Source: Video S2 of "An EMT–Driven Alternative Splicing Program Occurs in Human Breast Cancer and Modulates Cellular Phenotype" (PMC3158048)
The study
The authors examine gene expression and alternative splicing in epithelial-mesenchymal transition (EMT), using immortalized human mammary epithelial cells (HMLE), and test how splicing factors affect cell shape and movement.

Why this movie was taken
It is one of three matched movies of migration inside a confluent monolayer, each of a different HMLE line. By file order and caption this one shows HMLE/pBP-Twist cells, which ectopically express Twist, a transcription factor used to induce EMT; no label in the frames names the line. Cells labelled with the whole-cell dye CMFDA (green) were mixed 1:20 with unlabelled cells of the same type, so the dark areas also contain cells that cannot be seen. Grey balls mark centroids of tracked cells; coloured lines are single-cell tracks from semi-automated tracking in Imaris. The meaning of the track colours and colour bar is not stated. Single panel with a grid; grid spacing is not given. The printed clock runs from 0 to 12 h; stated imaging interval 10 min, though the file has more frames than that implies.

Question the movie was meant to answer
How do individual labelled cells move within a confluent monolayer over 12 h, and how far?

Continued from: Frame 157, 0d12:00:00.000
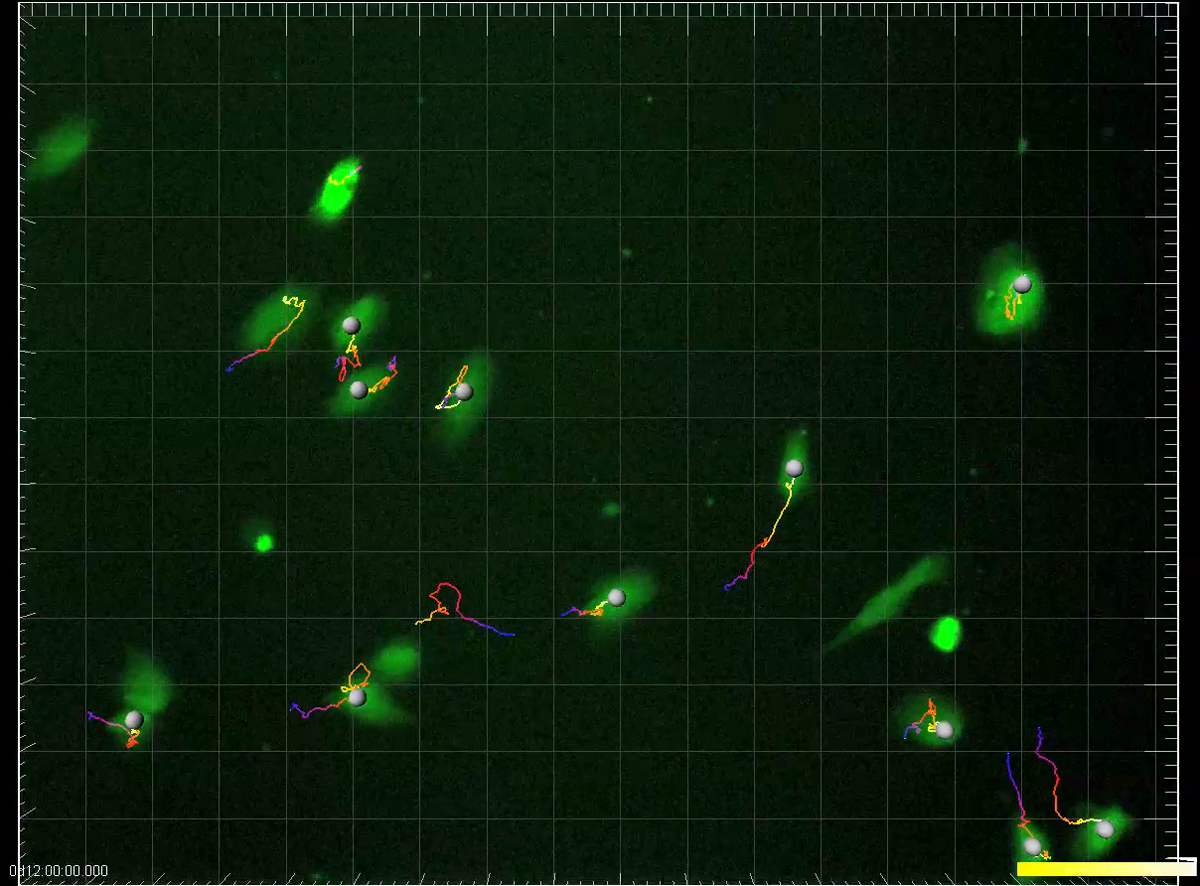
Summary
These Twist-expressing mammary cells move mainly as individuals within a packed layer. Many are already spindle-shaped at 0 h. A touching pair parts by 0:20, and neighbours repeatedly slip past one another, which fits weakened adhesion, although no junction protein is labelled. At the far left, two labelled bodies slide over each other (2:10 to 5:20) and part again by 8:30.

Movement is slow and intermittent. A cell extends a process, holds its tip and draws up its body and rear, as the lower-left cell does from 0:50 to 2:10, probably by actomyosin contraction. Fronts often fail: that cell abandons its first axis by 5:20 and the next by 6:10, while the middle cell alternates between rounding (2:50, 4:30) and renewed advance (3:30, 7:00). One spindle keeps its axis and makes its longest run from 7:00 to 8:30.

The upper-left spindle withdraws a long process over 12 h while barely travelling, so mesenchymal shape and migration are separable. A round cell tightens over the first 2 h, breaks into lobes at 5:20 and pinches into two bodies by 5:30. These lose their neck by about 8:00 and become one spindle by 12:00.

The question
Labelled cells creep separately, with pauses and reversals, and no whole-sheet flow appears. Comparing 0:00 with 12:00, the farthest tracked spindle ends about two grid squares from its start. The middle and lower-right compact cells cover nearly two, the slender cell about one and a half, two others about one to 1.3, and most of the rest less; the median tracked cell moves 0.7 square.

The matched movies show that this is little. Control HMLE/pBP cells (Video S1) end a median of about 17% of the field width from their starts and at most 32%, many along nearly parallel tracks, against 4% and 12% here. Twist cells with ESRP1 restored (Video S3) reach about 7% and 26%, in mixed directions. So in a confluent layer Twist goes with less net travel and less shared direction, and ESRP1 with partial recovery of distance but not of alignment. Loss of junction-coupled guidance is a plausible cause, but it is not tested here.

Distances in micrometres are unavailable because grid spacing is not given. Each line is one field of selected tracks, the scales may differ, and some tracks are incomplete. The far-left track mixes two overlapping bodies, and unlabelled neighbours are invisible.

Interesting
1. An untracked cell near the upper-left edge moves about 1.5 squares toward its own thin process, whose tip stays nearly fixed until about 7:00 and then advances by about 0.7 square. With the lower-left cell, this suggests anchored leading processes guide travel. Confidence in the movement is high, in the mechanism moderate. Image paxillin and myosin II, then inhibit myosin or sever the process by laser.

2. The upper-left spindle shortens from about three squares to 1.2 with little net movement. Its tip adhesion may release without a competing front, or neighbours may block its body. Confidence in the shortening is high, in the cause low. Label all membranes and adhesions, and repeat at lower density.

3. The round cell's lobing and pinching precede re-spreading into one smooth spindle. It may be a delayed division whose furrow regressed, or blebbing before re-attachment; two overlapping daughters remain possible. Confidence in recovery is high, in failed cytokinesis moderate to low. Image H2B and a membrane marker in three dimensions, with a caspase reporter, and count nuclei.

